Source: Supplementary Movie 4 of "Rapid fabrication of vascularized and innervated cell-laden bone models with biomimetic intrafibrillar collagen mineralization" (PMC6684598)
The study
The authors embed human bone marrow mesenchymal stem cells (hMSCs) in 3D rat-tail type I collagen hydrogels and compare gels mineralized with a calcium- and phosphate-rich medium containing milk osteopontin, gels in standard osteoinductive medium (OIM: dexamethasone, ascorbic acid, β-glycerol phosphate), and untreated gels.

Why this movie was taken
It is the comparison for Supplementary Movie 3, which shows cells in a mineralized gel. According to the supplement, here the cells are in OIM, the positive control for bone-cell differentiation. It is a single-panel series of 10 frames of one field, with a grey image and a magenta overlay. The text available does not say what the magenta reports or how the grey image was made, so magenta objects should not be named. Frame interval, total duration and culture day are not given. The supplement gives a 50 µm scale bar, but none is visible in the frames seen.

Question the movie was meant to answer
What do cells in the OIM-treated collagen gel do over time, in position and in shape, including any processes?

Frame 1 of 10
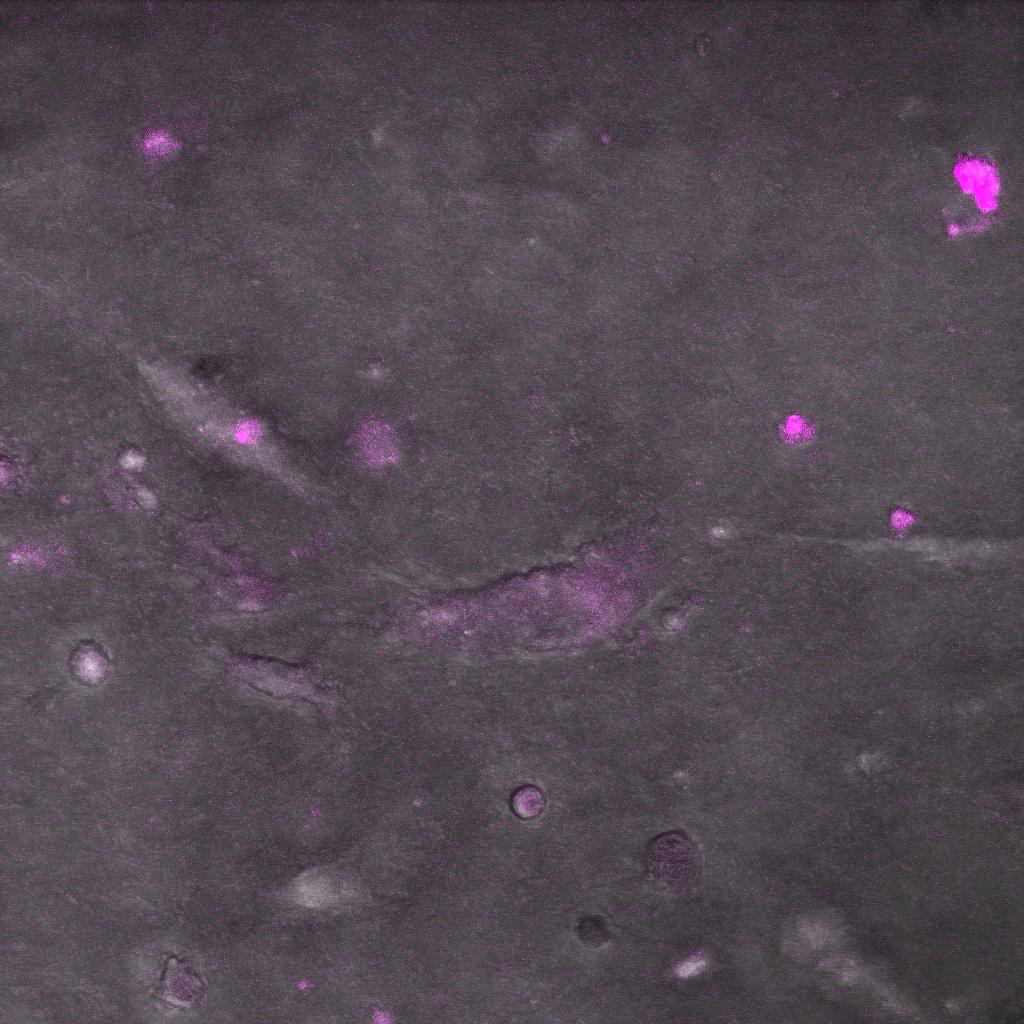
Human marrow stromal cells live here inside a soft three-dimensional mesh of type I collagen fibrils. In such gels, cells generally grip fibrils through integrins, pull on them with actomyosin, and spread or crawl by squeezing through or degrading the mesh. The induction medium pushes them toward the osteoblast fate: dexamethasone supports the osteogenic gene programme, ascorbate allows collagen hydroxylation and secretion, and β-glycerol phosphate supplies phosphate once alkaline phosphatase cleaves it. That programme normally takes days to weeks, so the movie tests short-term behaviour instead: whether cells move, reshape, or extend and retract processes, for comparison with cells in mineralized gel.

At the start, several cells have already spread. The largest in focus is broad and elongated with tapered ends, carrying diffuse overlay signal, and slimmer spindles lie nearby, some blurred because they sit at other depths. This suggests adhesion to the matrix, and no branched, osteocyte-like network of processes is evident. Scattered among them are compact round bodies, which could be unspread, dividing or dying cells, or debris. The strongest overlay signal sits in small clumps, mostly away from the spread cells; its identity is unknown, so it cannot report differentiation or mineral. One frame cannot show motility.

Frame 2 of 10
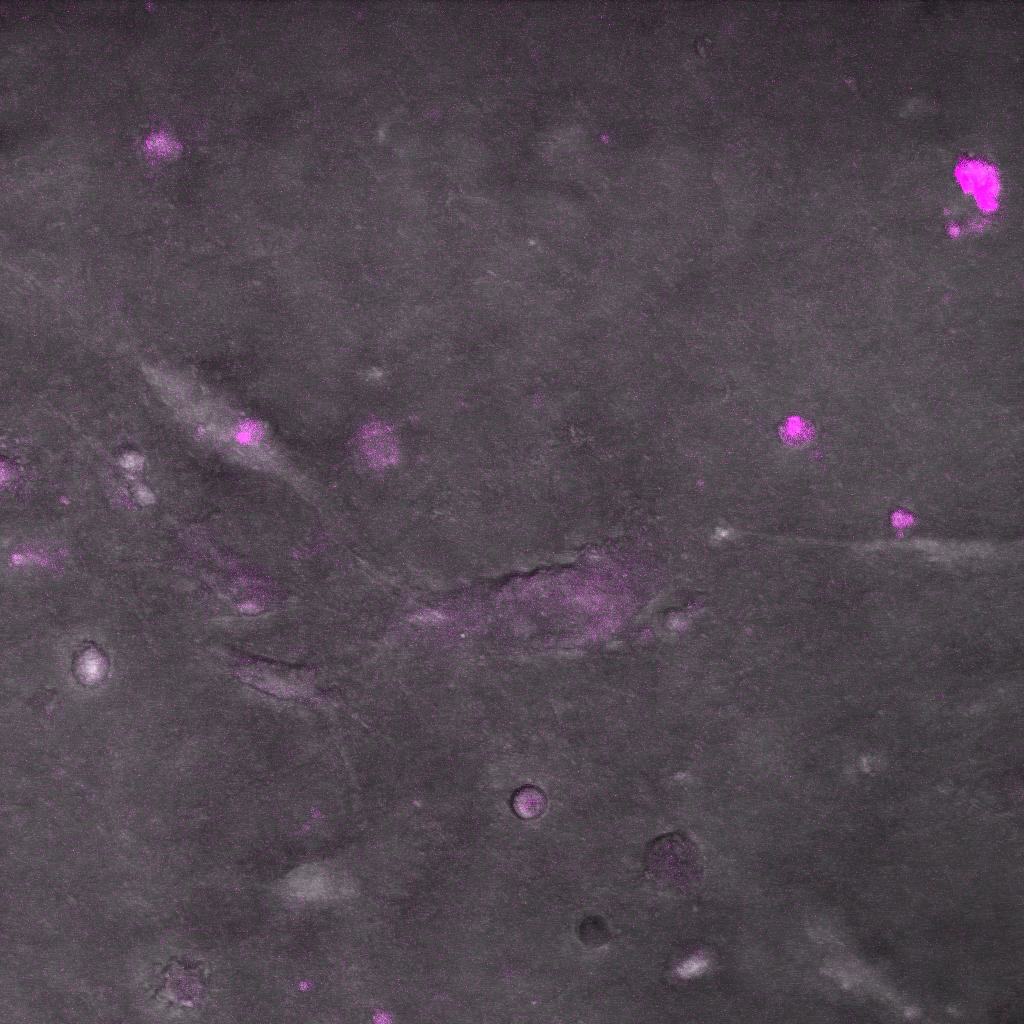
The spread stromal cells are remodelling their edges while staying largely in place, as expected of cells that hold onto fibrils at several points and pull against them. The large cell keeps its position, but its contour shifts: the sharp upper margin becomes shorter and the end facing the smaller spindles looks narrower. The small spindle below it now tapers into a finer tip, with faint strands beyond, and a thin line continues from the upper spindle toward the large cell. These could be extending processes, collagen fibrils drawn taut by traction, or structures brought into view by a small focus change.

The angular cell near the lower edge changes most clearly in outline, becoming rounder with an irregular, scalloped border. That suggests active cortex or membrane, through short protrusions or blebbing, and does not by itself mean death. Most compact round bodies and strong overlay clumps barely move, so whole-field drift cannot explain these local shape changes.

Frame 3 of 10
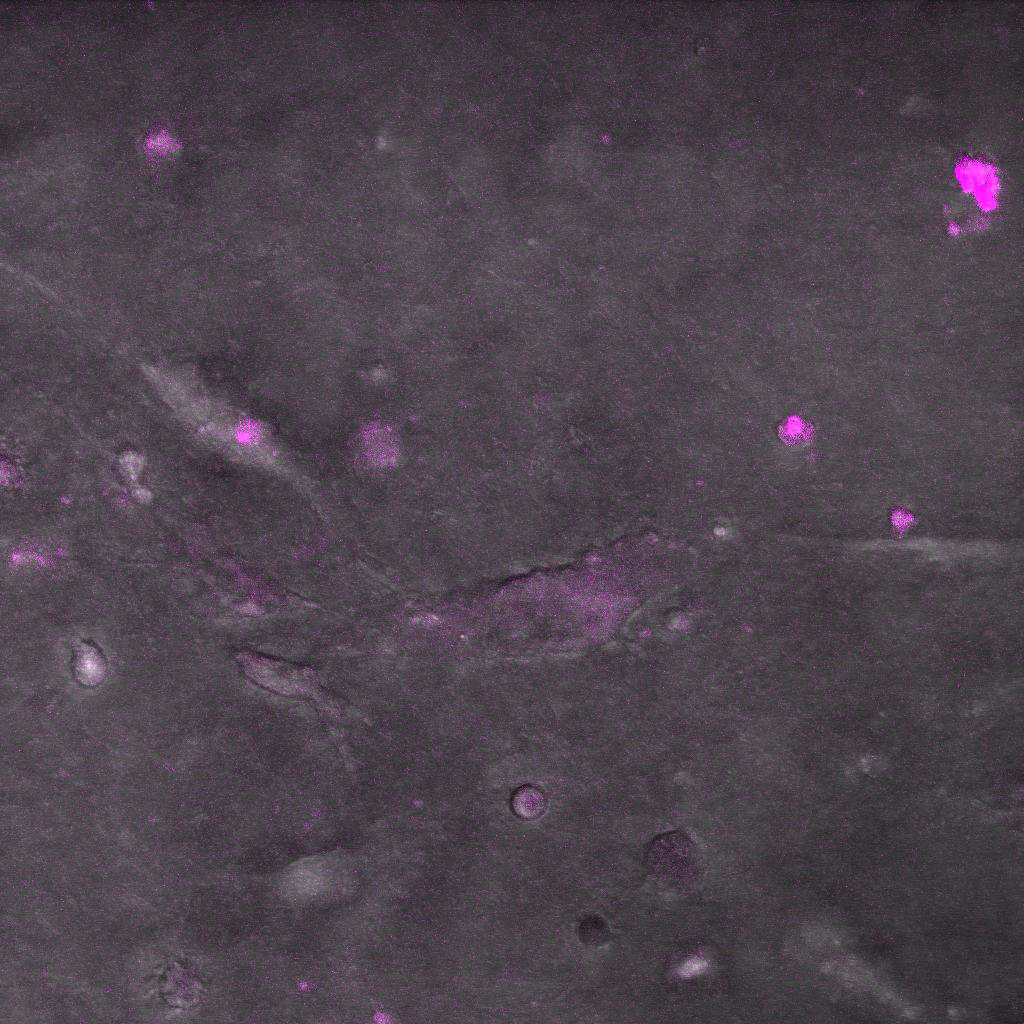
The stromal cells keep reshaping at their ends while their bodies stay put, which fits cells anchored in fibrils that extend and withdraw edges locally rather than crawl. The large cell's sharp, ruffled upper margin now runs farther toward the end away from the spindles. The shortening I noted last time therefore may have been a brief fluctuation or a focus effect rather than lasting retraction.

The small spindle below it is better defined, but its blunt outer end has not clearly moved. Its opposite end still tapers into two faint strands and looks thicker near the body, so the cell is probably filling a process on that side before any release of the other. The neighbouring cell with diffuse overlay now shows a thin pointed process toward the large cell. It could be newly extended, but several outlines sharpened together, so a small focus shift may have revealed it.

Beside the upper spindle, one compact body has become teardrop-shaped, its point aimed at a smaller bright body next to it. The two may be linked by a thread of cytoplasm, or be lobes of one rounded cell. No cell has clearly migrated.

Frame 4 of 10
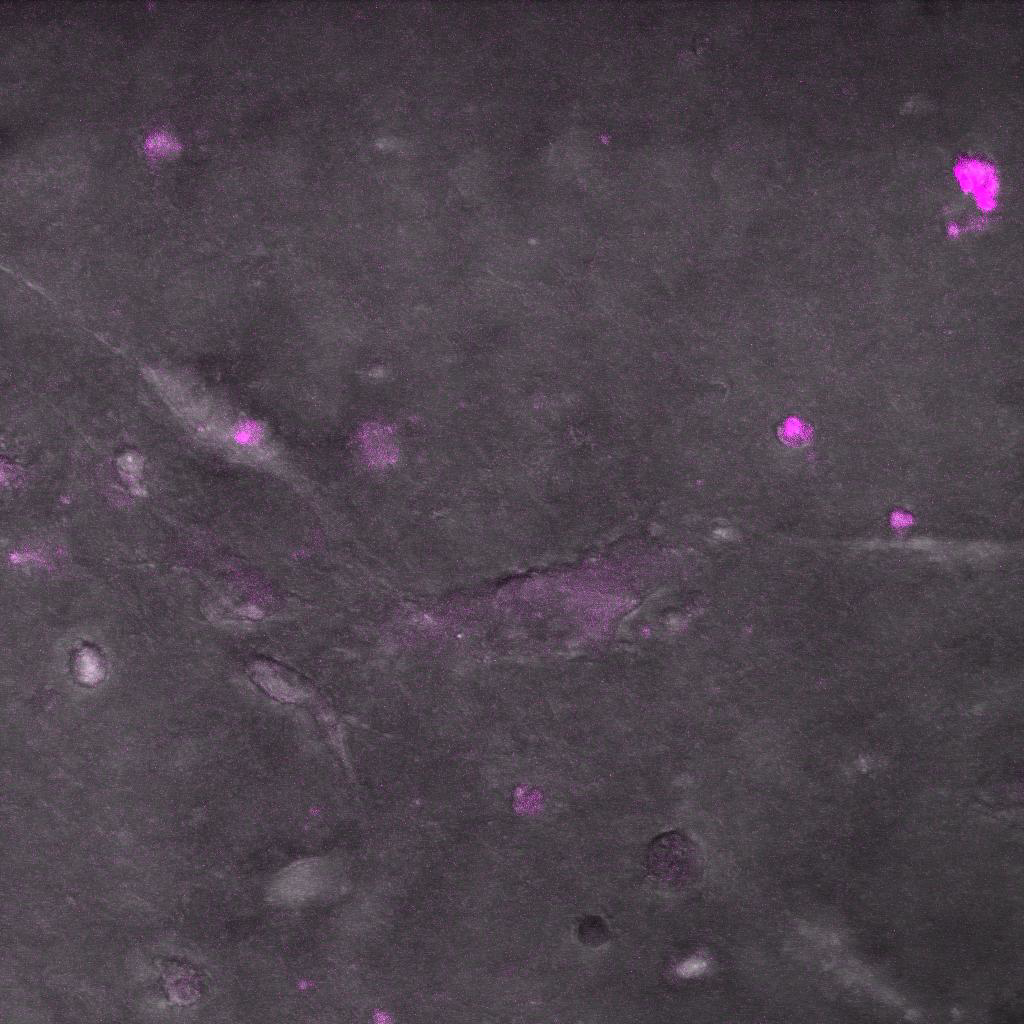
The small stromal spindle is now the most active spread cell and may be starting to pull its body along. Its blunt outer end has drawn in for the first time, toward the strands ahead, and the body has become a compact oval. The opposite end has narrowed into a clear process that forks into two fine strands. This is what a mesenchymal cell in collagen does when its leading process grips fibrils while actomyosin draws in the rear. Some of the added sharpness could come from focus, but the rear has actually shifted.

The most abrupt change is in a round body below the large cell. Its sharp, smooth rim has vanished within one interval: its optical contrast is less than half what it was, while its overlay signal has risen by about half. Its position has not changed and the neighbouring dark sphere is as crisp as before, so a general focus shift is unlikely. A rounded cell whose membrane has given way, losing its refractive contents, would look like this. Since the overlay's target is unknown, death is probable rather than shown, and a move of this one body in depth remains possible.

The large cell stays anchored. The neighbour's pointed process has faded, so it was either withdrawn or only briefly in focus. The two compact bodies by the upper spindle now nearly touch.

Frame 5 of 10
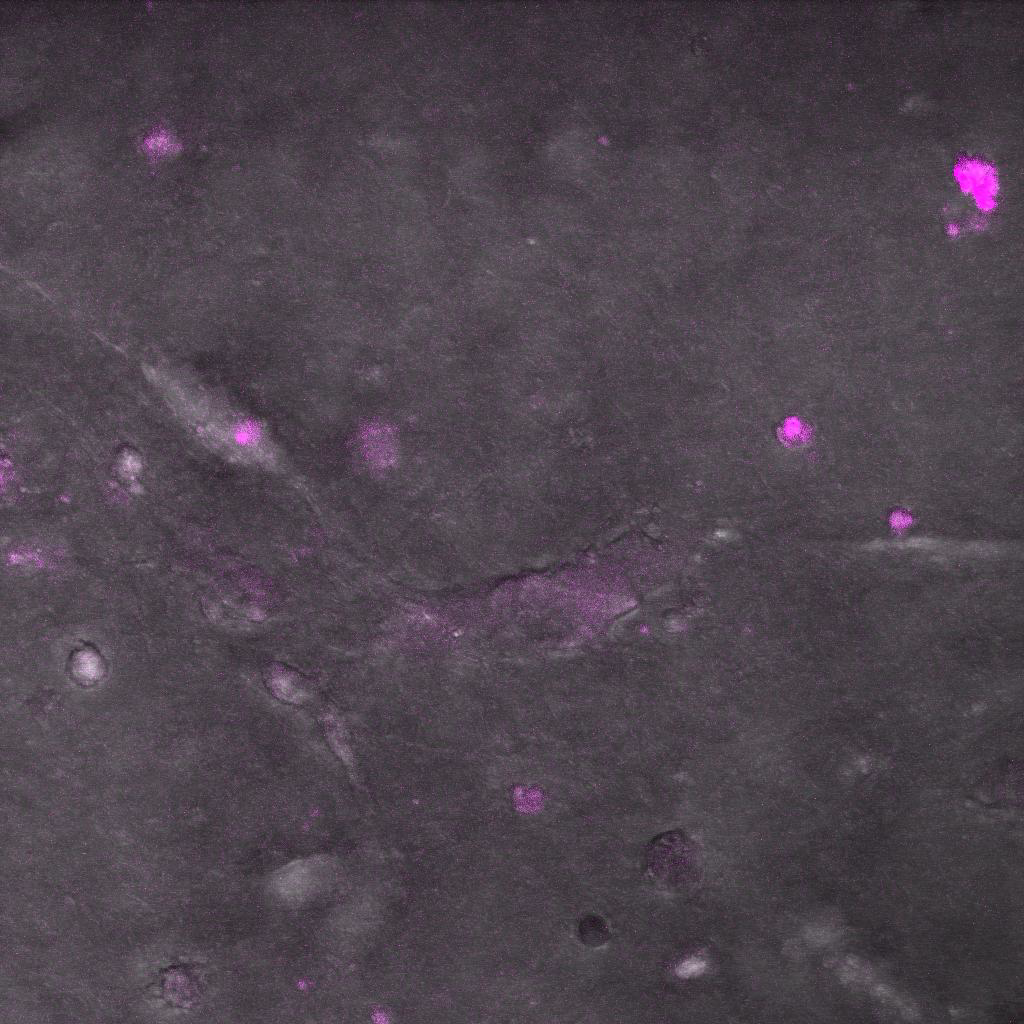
The small stromal spindle keeps hauling its rear forward, now for a second interval in the same direction, which strengthens the case for real translocation rather than a focus effect. Its body has shortened from an elongated oval to a smaller, rounder one, while the process ahead has thickened into a second swelling joined by a narrow neck. Probably actomyosin contraction at the rear is driving cytoplasm into the process, with the neck marking a tight passage in the collagen; a neck that dips out of focus would look similar. The side strand of the fork is no longer visible, but the main strand persists, so the cell may be settling on one direction.

The large cell holds its centre but withdraws part of its far end. The lower lobe there has pulled back in its largest step so far, leaving a sharp, inward-curving edge between points that stay put. Such an arc is what cortical tension draws between remaining adhesions once those in between let go. At the upper corner of the same end, the margin peaks into an angular tip with a small rounded bump just beyond it.

The two compact bodies by the upper spindle have moved closer again. Most other compact bodies stay in place, so gel drift does not explain the small spindle's advance.

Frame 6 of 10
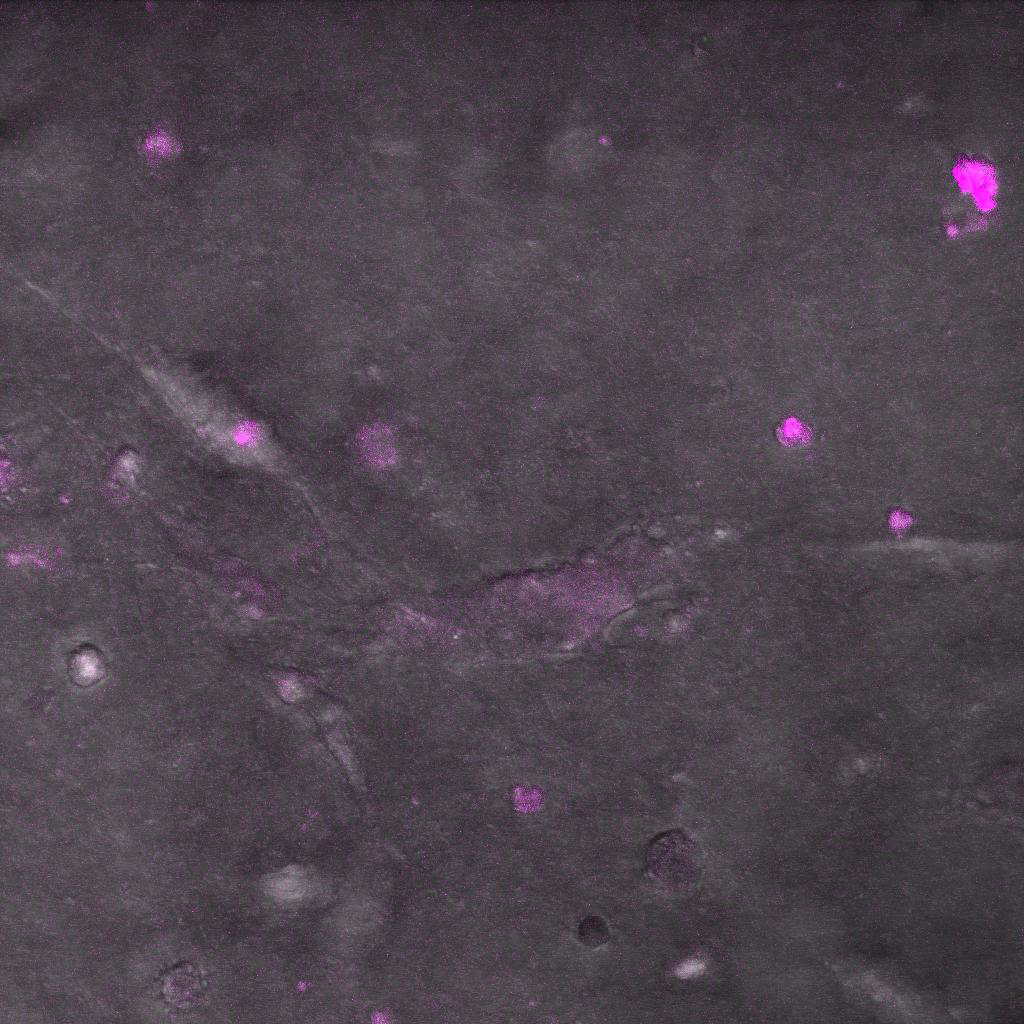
The small stromal spindle draws in its rear for a third interval and moves its contents through the narrow neck rather than lengthening. Its rounded rear has shrunk to a compact bright knob, while the neck has broadened into a continuous sleeve leading to the forward swelling. The front tip has barely moved, so the cell is redistributing its volume along an existing process. Since this retraction began, the rear has advanced by roughly 40% of the cell's starting body length. Rear actomyosin contraction pushing cytoplasm past a tight spot in the collagen is a likely mechanism; in simulations such rear squeezing can drive a cell through a matrix (PMC7480866). The widened neck makes a fixed constriction less likely, though a slight focus change could also reveal the sleeve.

The neighbour with diffuse overlay has lost its rounded lower lobe and now looks like a slim, oblique spindle. It probably withdrew that edge, unless the lobe left focus.

The large cell's lower far-end lobe has pulled back a little more and its curved edge has lengthened, while rounded bumps still cap the upper corner. Of the two compact bodies by the upper spindle, which had been closing, the smaller is no longer distinct. It has merged with its partner, shrunk or left focus.

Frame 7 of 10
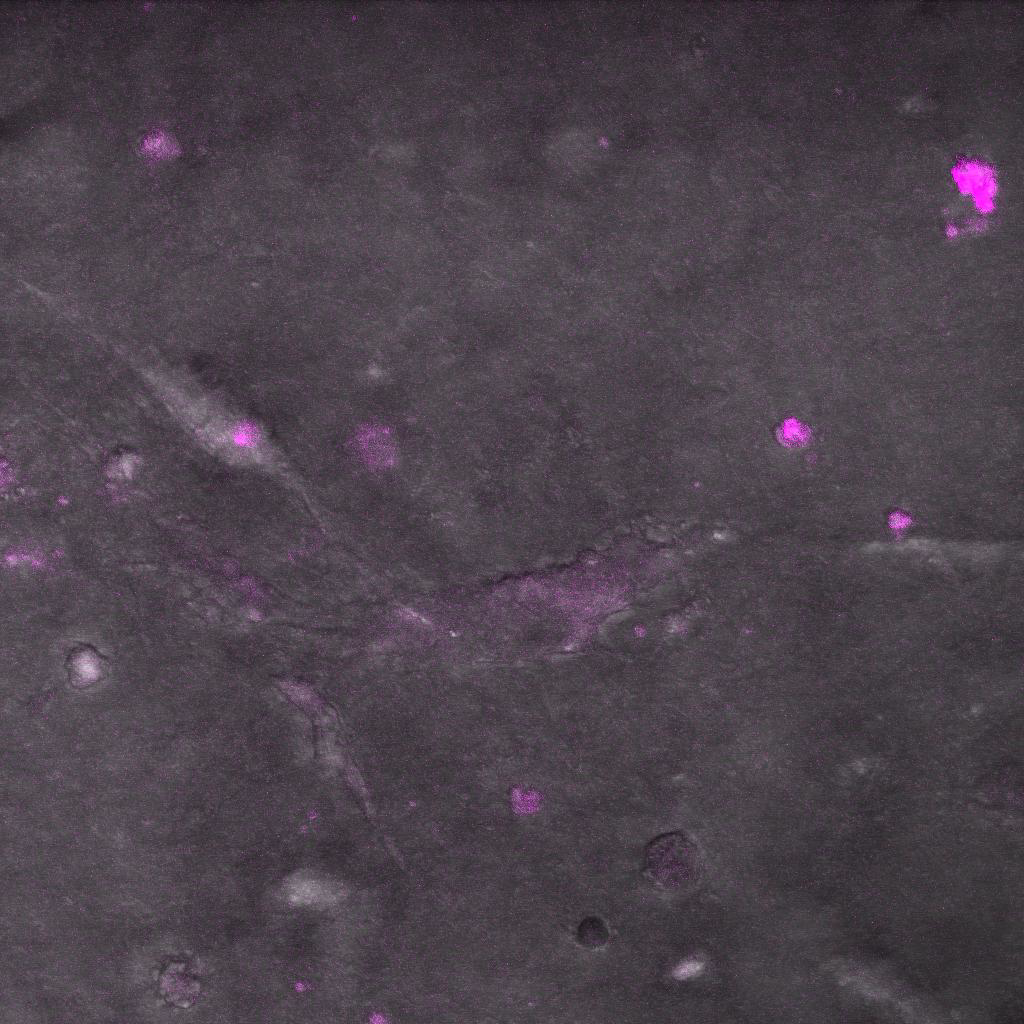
The small stromal spindle has resolved its lumpy, two-part shape into one slender body and is now advancing at the front. The rear knob has flattened into a tapered tail, the forward swelling has merged with the sleeve, and the tip of the thick part reaches farther along the faint strand ahead. The strand's far end has hardly moved, so the cell is probably feeding cytoplasm into an existing process, or following a collagen fibril, rather than building a new one. The rear tip has shifted only slightly, so this interval shows mainly elongation, perhaps because contraction has eased and the tail still grips the matrix. The knob's loss of brightness could partly reflect a change in depth.

A gently curved line now runs from the lower end of the neighbouring cell toward the large cell's near end, where only broken traces lay before. It could be a thin process from the neighbour, a collagen bundle pulled taut between the two cells, or a structure coming into focus; contact is not shown.

The large cell's main body remains anchored. Its far end keeps the inward-curving lower edge, and the rounded bumps at the upper corner look larger, possibly blebs.

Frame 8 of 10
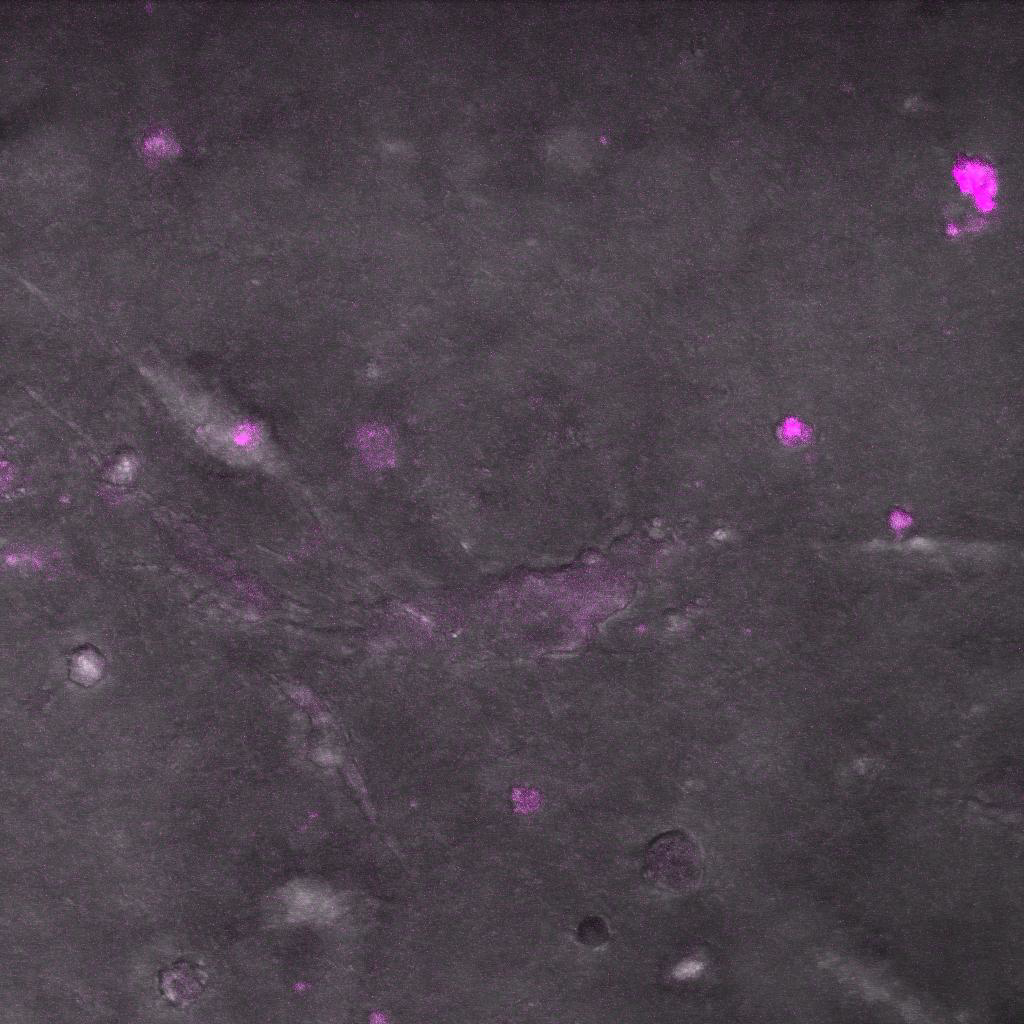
The small stromal spindle has paused its advance and its shape is becoming lumpy again. The tip of its thick part sits where it did last time and the thin tail has hardly moved, but the smooth middle now carries rounded swellings along one flank, the brightest at mid-length. Slender elongation therefore did not last; the cell seems to alternate between stretching and bunching. Probably renewed cortical contraction is pushing cytoplasm or blebs into gaps in the collagen, although a small depth change could also bring these bulges into view.

The large cell stays anchored, and the rounded bumps on its upper margin and far end stand out more crisply without clearly spreading. Their shape favours blebbing over thin, spiky probing, but does not by itself indicate death. The withdrawal of its lower far-end lobe has almost stopped, leaving the curved edge in place.

The curved line between the neighbour and the large cell persists, which makes a passing focus flicker less likely. Other fine, straight strands have become visible between the upper spindle and the large cell. These could be collagen fibrils under tension or thin processes, and the upper spindle's own extension looks fainter, so no cell contact can be claimed.

